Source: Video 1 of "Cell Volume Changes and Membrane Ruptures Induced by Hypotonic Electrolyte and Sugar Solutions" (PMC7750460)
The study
The authors replace the growth medium of Chinese-hamster-ovary (CHO) epithelial cells, attached to a glass-bottomed chamber, with diluted Leibovitz's medium, sucrose solutions of matching osmolarity, or distilled water. They follow the cells by microscopy for up to 60 min at 37 °C and compare the observations with a theoretical model of water and solute flow across the membrane.

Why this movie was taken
It is the bright-field example of how cells behave at very low osmolarity. The text cites it with the most dilute Leibovitz-water solution (32 mosM/L or lower) and with a figure of cells in distilled water; which of these was used for this file, and how long the cells had been exposed, is not stated. Single bright-field panel, 60× objective, no dye or fluorescent marker. Bright-field recordings in the study were made at 1 frame per second; whether the 14 frames here keep that interval is not stated. No clock or scale bar is visible in the frames supplied.

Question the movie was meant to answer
What happens to the shape, size and appearance of cells over time in a strongly hypotonic medium?

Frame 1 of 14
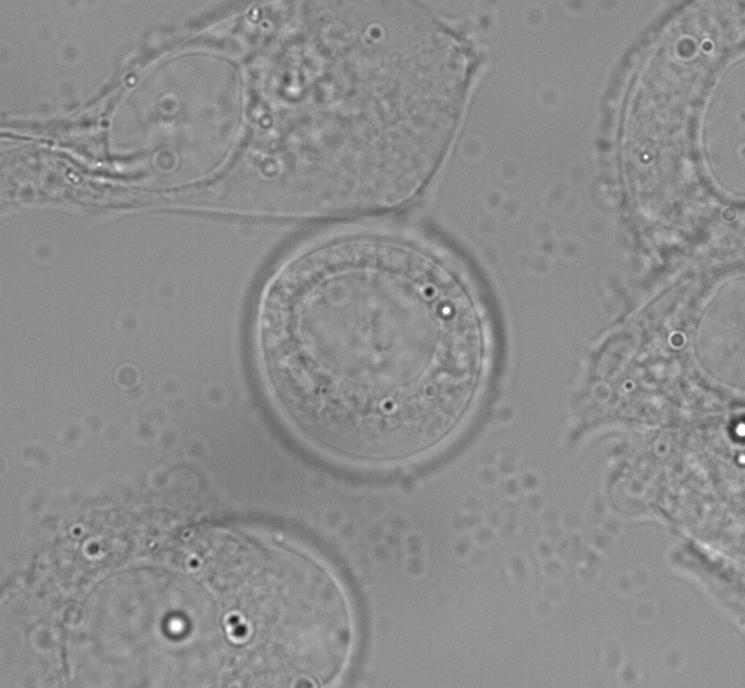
These are CHO epithelial cells attached to glass, seen without label, so contrast comes from refractive-index differences between water, cytoplasm, nuclei and granules. The plasma membrane lets water through far faster than most solutes, and a cell normally holds its volume by balancing ions across it through pumps and channels, while the actin cortex and adhesions hold its shape. In a medium at or below about 32 mosM/L, against roughly 300 inside a mammalian cell, water should rush in. The test is how far membrane reserve and cortex can accommodate that, and whether solute loss can relieve it before the membrane fails.

Exposure has probably begun, though there is no pre-dilution frame to compare. The central cell is almost perfectly round, as expected if internal pressure outweighs adhesion and cortical shape, although rounding for mitosis or poor attachment could look similar; its visible nuclear outline argues against metaphase. Its granular organelles ring the nucleus, leaving a clearer zone along one margin. The lower cell bulges into a smooth, granule-poor dome, probably a large bleb where membrane has parted from cortex. The upper neighbour keeps a tapered process, so it still retains adhesion and some cytoskeletal shape. Nuclei look large and pale, consistent with dilution. The small refractile bodies are probably lipid droplets or vesicles.

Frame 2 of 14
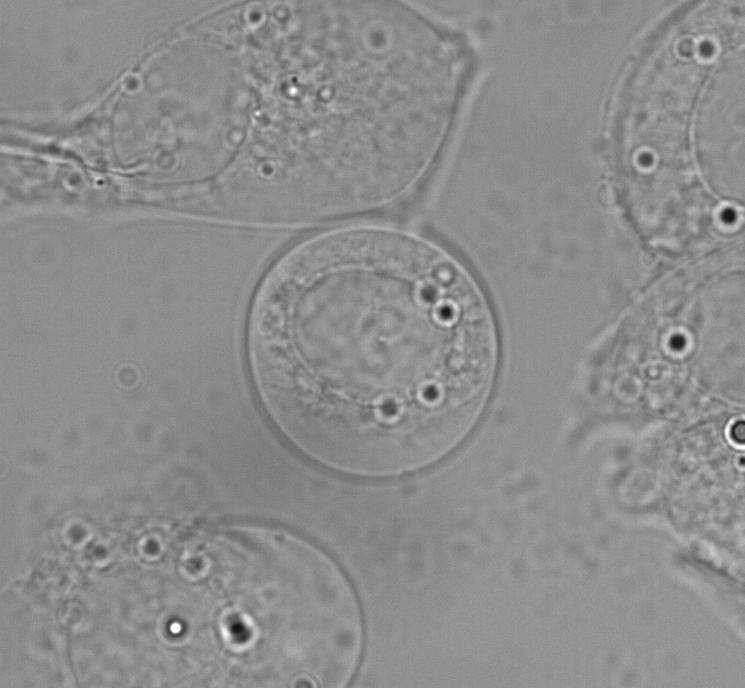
The cells may still be taking up water with their envelopes intact, but this step cannot be read as a volume. The focal plane has moved off the glass, probably nearer the cells' widest level, which also reverses the contrast of the refractile bodies. The central cell's radius comes out anywhere from 2% smaller to 6% larger, depending on which line of its rim is followed, and about 4% larger along the steepest part of the edge. A uniformly swelling sphere would then gain roughly a tenth in volume, with much or all of it possibly due to focus. Its nucleus is little changed.

The organelles stay in their ring around the nucleus and the clear margin beneath the membrane remains, so any new fluid probably collects there while cytoskeleton and endomembranes hold the organelles back. The refractile bodies keep nearly the same positions, suggesting they remain caged or tethered. The lower cell's dome persists, and one right-hand neighbour shows a small bleb-like bulge at its margin. The upper cell's belly bulges smoothly toward the central cell while its process and pointed corner hold, so adhesions still resist full rounding. No membrane break or collapse is visible.

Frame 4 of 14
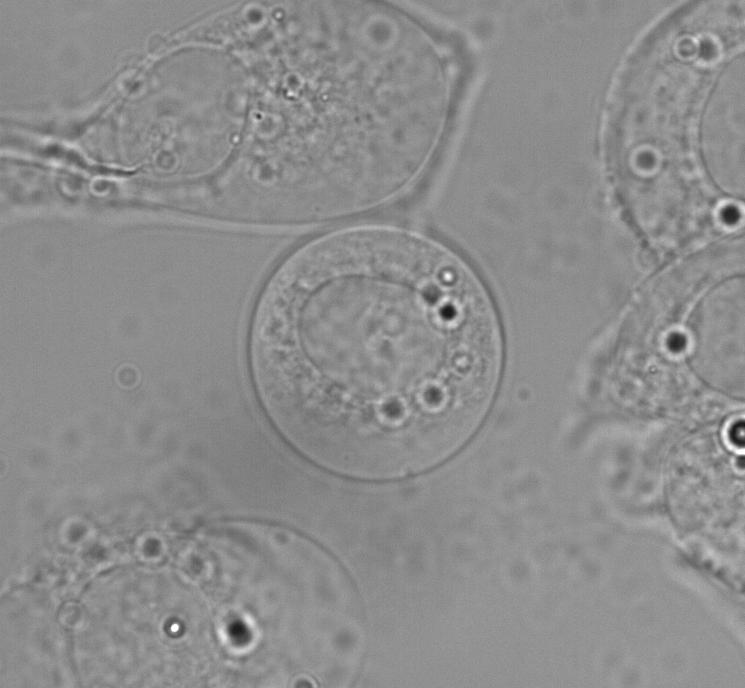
Swelling is now slight in the central cell, whose outline is only about 1% wider than before; a sphere would gain only about 3% in volume, close to what can be measured here. Water entry is probably meeting less osmotic drive as the cytoplasm dilutes and solutes leak out, or more resistance as membrane reserve is used up.

The upper cell still seems to be yielding: its belly advances toward the central cell by about 1.5% of that cell's diameter, farther than its own nucleus moves, while its opposite corner and process hold. Pressure is therefore probably pushing out the margin that adhesions restrain least, although focus could add to the shift.

The central nucleus is no wider and perhaps slightly narrower, so it is not visibly following the cell. The plane of focus is still drifting, which probably explains why several nuclear envelopes now look crisp while the rim of the lower dome fades.

The upper right-hand cell's small bulge fades while a rounded one appears near its junction with the cell below, suggesting local membrane blebbing, though focus could contribute. The granule-poor crescent and the lower dome persist, with no visible rupture.

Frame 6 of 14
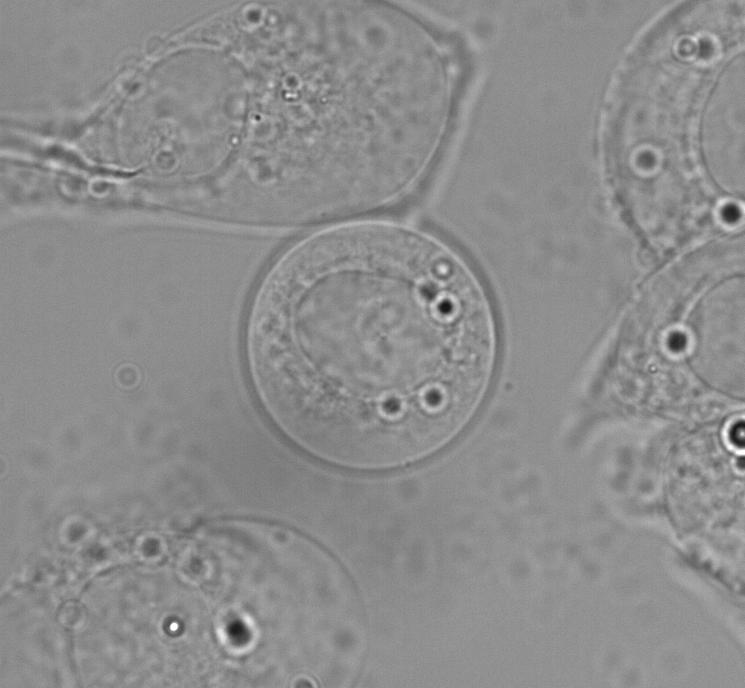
The central cell has stopped visibly swelling. Its rim narrows by about 1–2% along every line that can be followed. The neighbours' rims and refractile bodies keep a steady contrast, so the microscope's focus has settled; the broadening dark band around the central cell comes from that cell itself, which is probably lifting or tilting so that the focal plane cuts it away from its widest level. A small loss of volume would look similar. The membrane stays continuous, and the nucleus keeps roughly its size.

The cell also edges toward its upper neighbour, so it is probably only weakly anchored. Its nucleus and upper refractile bodies travel with it, but the two lower bodies lag and one small body fades. The organelle-poor crescent beside them narrows slightly. A small tilt or roll would explain all of this, although the contents could also be shifting in diluted cytoplasm.

The upper cell's belly meanwhile creeps a little toward the central cell and fine granules inside it shift the same way, consistent with continued slow yielding. Its adhesive process and the lower cell's dome persist, and the right-hand cells are nearly still.

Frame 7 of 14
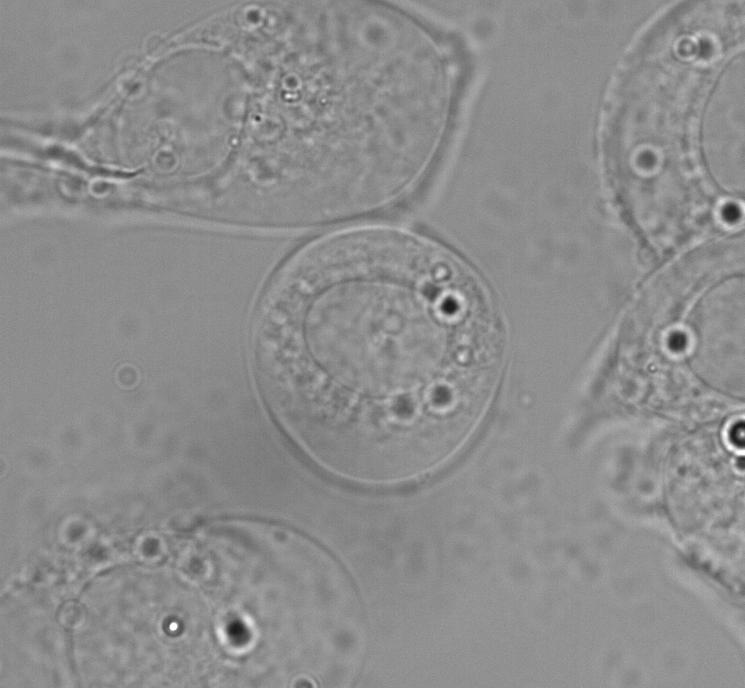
The central cell abruptly loses its round shape, so whatever kept it a taut sphere has changed within one frame. Its organelle-poor side bulges away from the upper neighbour, lengthening the cell by about 5% on that axis against 2–3% across. Two causes fit. The cortex may have given way or parted from the membrane locally, so that internal pressure pushes the weaker region out. Or the stretched membrane may have opened a tension pore, with a jet of cytosol jolting the cell. In the study's companion dye movie, one cell changes outline within a single frame just as a dye plume emerges, while its neighbours keep their dye. CHO cells swollen with nystatin can also leak contents for seconds and then reseal (PMC5082891).

The neighbours stay sharp and almost still, so a general focus shift cannot explain this, although this loosely held cell may also have tilted or slipped. The crescent widens while the nucleus and granules stay behind. Both flanks become very faint, with double contours that could be membrane lifting off the cortex, while the organelles beside the nucleus look like separate rounded bodies. Loss of cytoplasmic solutes would fit, but so would tilt at the margin. No open tear or escaping contents are visible; unlabelled cytosol would hardly show in bright field.

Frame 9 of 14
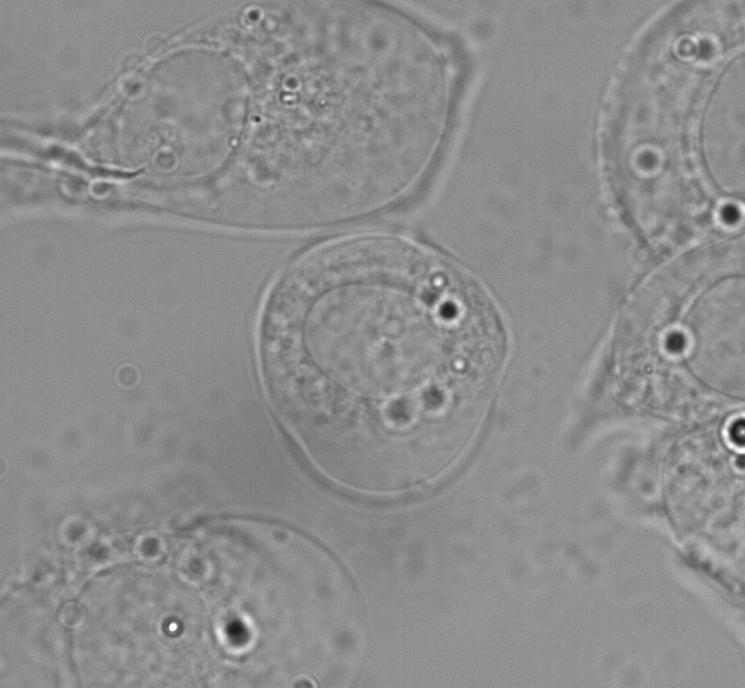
The central cell is resolving into two mechanical regions, a body still braced by its cortex and an organelle-poor bulge. Most of the change comes early, then nearly stalls. A shallow indentation now marks one shoulder of the bulge, and the opposite flank forms a blunt corner beside the organelle-rich cytoplasm. The body is about 2–3% narrower while total length barely changes, so the cell is probably redistributing fluid into the bulge, as in a broad bleb. If a pore opened, it has not emptied the cell: the outline encloses slightly more area than before the shape change. The nucleus and organelles do not enter the bulge, suggesting that cytoskeleton or endomembranes still hold them back. The cell also edges away from its upper neighbour, and its refractile bodies change contrast, so some tilt contributes. One flank's contour is a clear single edge again, which weakens the idea of membrane lifting there.

Yielding is not confined to this cell. At the end of the interval the middle right-hand neighbour's free margin, nearly still before, steps toward the central cell by about 1.5% of that cell's diameter. The cells on either side of it shift slightly inward in the same frame, the lower one with a rearrangement of its blurred marginal folds. That coordinated jolt fits a sudden release of cortex, adhesion or membrane tension in this group; no escaping contents are visible.

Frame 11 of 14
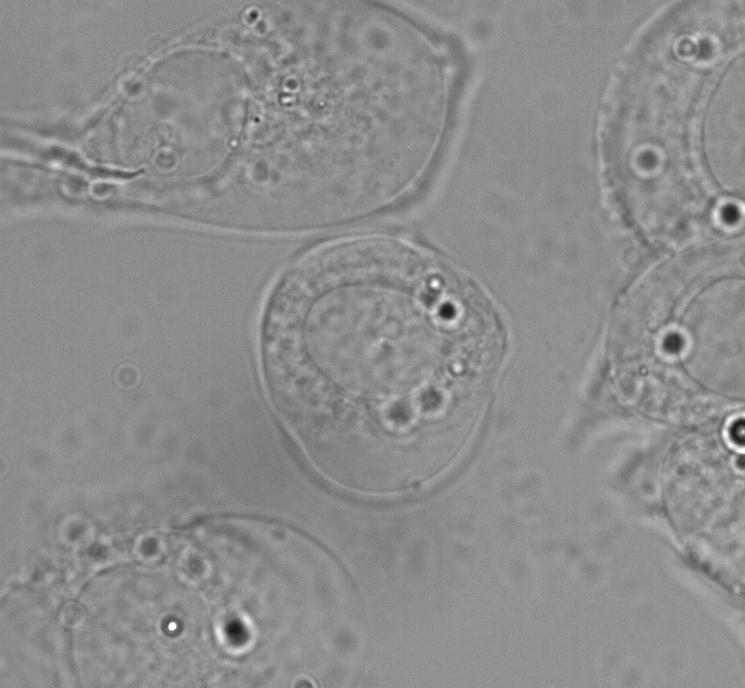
The middle right-hand neighbour keeps yielding after its sudden step. Its free margin advances steadily toward the central cell, by about 1.5% of that cell's diameter per frame. Motion fades inward: a granule near the margin moves about two thirds as far, the refractile body at the nucleus about two fifths, and the nuclear edge hardly at all. Internal pressure is therefore probably pushing out peripheral cytoplasm behind a margin whose cortex or adhesions are weakened, while the nuclear region is better held. Continued water entry would do this, but so would fluid redistributing within the cell, much of which lies out of view. The faint flared fringe beside that margin may be a remaining adhesion or thin lamella that the swelling body is overrunning. The small round outline at the junction with the cell above persists and is carried outward with the margin, so it is probably a bleb or vesicle attached there.

The lower right-hand cell has settled after its jolt. The central cell barely lengthens, but its second flank now dips inward below the corner, so the bulge looks more necked off from the braced body. Nuclei stay enclosed, and no membrane rupture is visible.

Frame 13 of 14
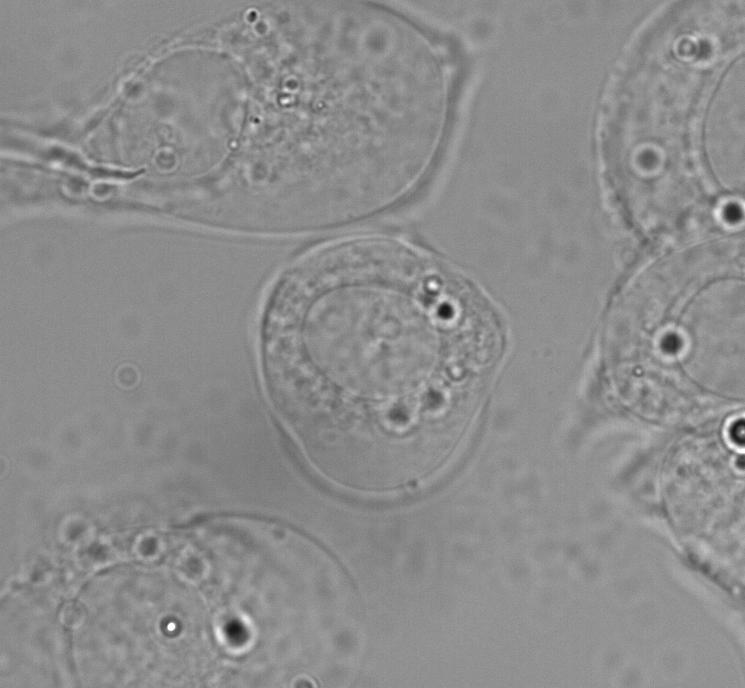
The middle right-hand neighbour keeps yielding: its free margin advances further toward the central cell, slightly faster late in the interval. The granule just behind that margin travels about three quarters as far, but the refractile body at the nucleus only about a third. Peripheral cytoplasm is therefore still carried outward while the nuclear region is better held. This probably reflects internal pressure pushing out a weakened cortex, although inflow and internal redistribution still cannot be separated.

The margin closes on its flared fringe, strengthening the idea that the swelling body is overrunning a remaining adhesion or thin lamella. Its border with the cell above also seems to shift toward that cell, so it may be pressing there too.

The central cell has nearly stalled, with its necked bulge no longer than before and slight shifts of its refractile bodies fitting tilt. The upper cell's belly is still creeping slowly outward while its corner and process stay put, so it too continues to yield at its least-anchored margin. The lower cell holds its shape, and no rupture is visible.

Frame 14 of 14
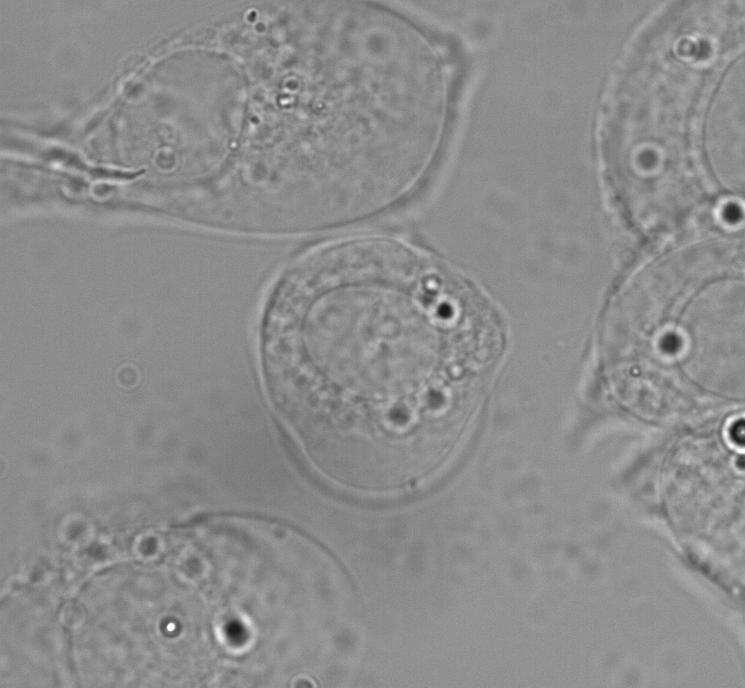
The middle right-hand neighbour is still creeping outward, at roughly half the pace of the step before. Its free margin and the granule just behind it edge toward the central cell, while the refractile body beside the nucleus moves only about a quarter as far. That repeats the earlier gradient, supporting a peripheral cortex that yields slowly to internal pressure while the nuclear region is better held.

The central cell keeps its necked, organelle-poor bulge without measurable growth, and its nucleus and granules stay in the braced body. Its dented flanks and corner would be hard to keep in a uniformly taut, pressurised membrane. Either cortex or attachments still hold those places in, or leakage has relieved much of the pressure; bright field cannot separate these. The upper cell's process and the lower cell's dome hold, while the upper cell's belly creeps on very slowly.

The sequence therefore ends with continuous-looking membranes and enclosed nuclei. At this dilution, these cells yield locally and at different times, and none visibly bursts open. Whether small or resealing pores have opened, or rupture follows later, remains unknown.

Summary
Water crosses the CHO plasma membrane much faster than most solutes, so in near-water medium the cytoplasm draws water in. Membrane reserve, actin cortex and adhesions then set how far and where each cell expands. Times are frame numbers; at the study's 1 frame per second, the series would span about 13 s.

Between frames 1 and 4 the round central cell widens by a few per cent at most, and refocusing accounts for an unknown share. By frame 6 it narrows by 1–2% as it lifts or tilts. At frame 7 it abruptly loses its roundness: its organelle-poor side bulges, and by frames 9–11 a necked lobe has formed. By the end the cell is about 3% longer than at frame 4 and about as wide, so the lobe probably reflects redistributed fluid more than net swelling.

At frame 9 the middle right-hand neighbour's free margin steps outward as its lower neighbour jolts; the margin then advances through frame 14, by about 8% of the central cell's diameter in all. The upper cell's belly creeps outward throughout frames 2–14. No cell visibly bursts open.

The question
Partly answered. Cells become round or domed, enlarge little over these frames, and then deform locally, some of them suddenly and at different times. Frames 1–6 show the central cell as a near-sphere, frames 7–11 its change to a lobed body, and frames 9–14 the neighbour's spreading margin. Nuclei stay enclosed and envelopes look continuous, while the cytoplasm beneath the domed or lobed membrane of the lower and central cells is granule-poor.

Volume cannot be measured from one focal plane that drifts early on, and most cells extend out of view. Without a pre-dilution frame, clock or permeability marker, the movie cannot give total swelling, rates, solute loss or small-pore formation. It also cannot say whether rupture or volume recovery follows.

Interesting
1. The central nucleus does not visibly enlarge as its cell deforms. The lamina may resist stretch, as nuclear-envelope tension seems to limit hypo-osmotic swelling of chondrocyte nuclei (PMC9410708), or nuclear solutes may leave. Confidence is low to moderate because its far edge is hard to follow; confocal volumes with labelled histone and membrane, with and without lamin A/C depletion, would test it.

2. Organelles stay out of the central lobe, while in the middle right-hand cell a peripheral granule moves two to three times as far as the body beside the nucleus. Cytoskeleton or endomembranes may form a porous cage that lets fluid pass. Confidence is high for the exclusion and moderate for the cause; label actin, membrane and ER, then depolymerise actin or microtubules.

3. Shape changes begin within a single frame, in the central cell at frame 7 and on the right at frame 9. A tension pore could do this: in the companion movie a dye-loaded cell changes outline as its dye escapes, and swollen CHO cells can leak and reseal (PMC5082891). Local cortex or adhesion failure is the alternative. Confidence is high for the sudden onset and low for the pore, since neither cell visibly collapses; record bright field and a cytosolic dye together at higher speed.

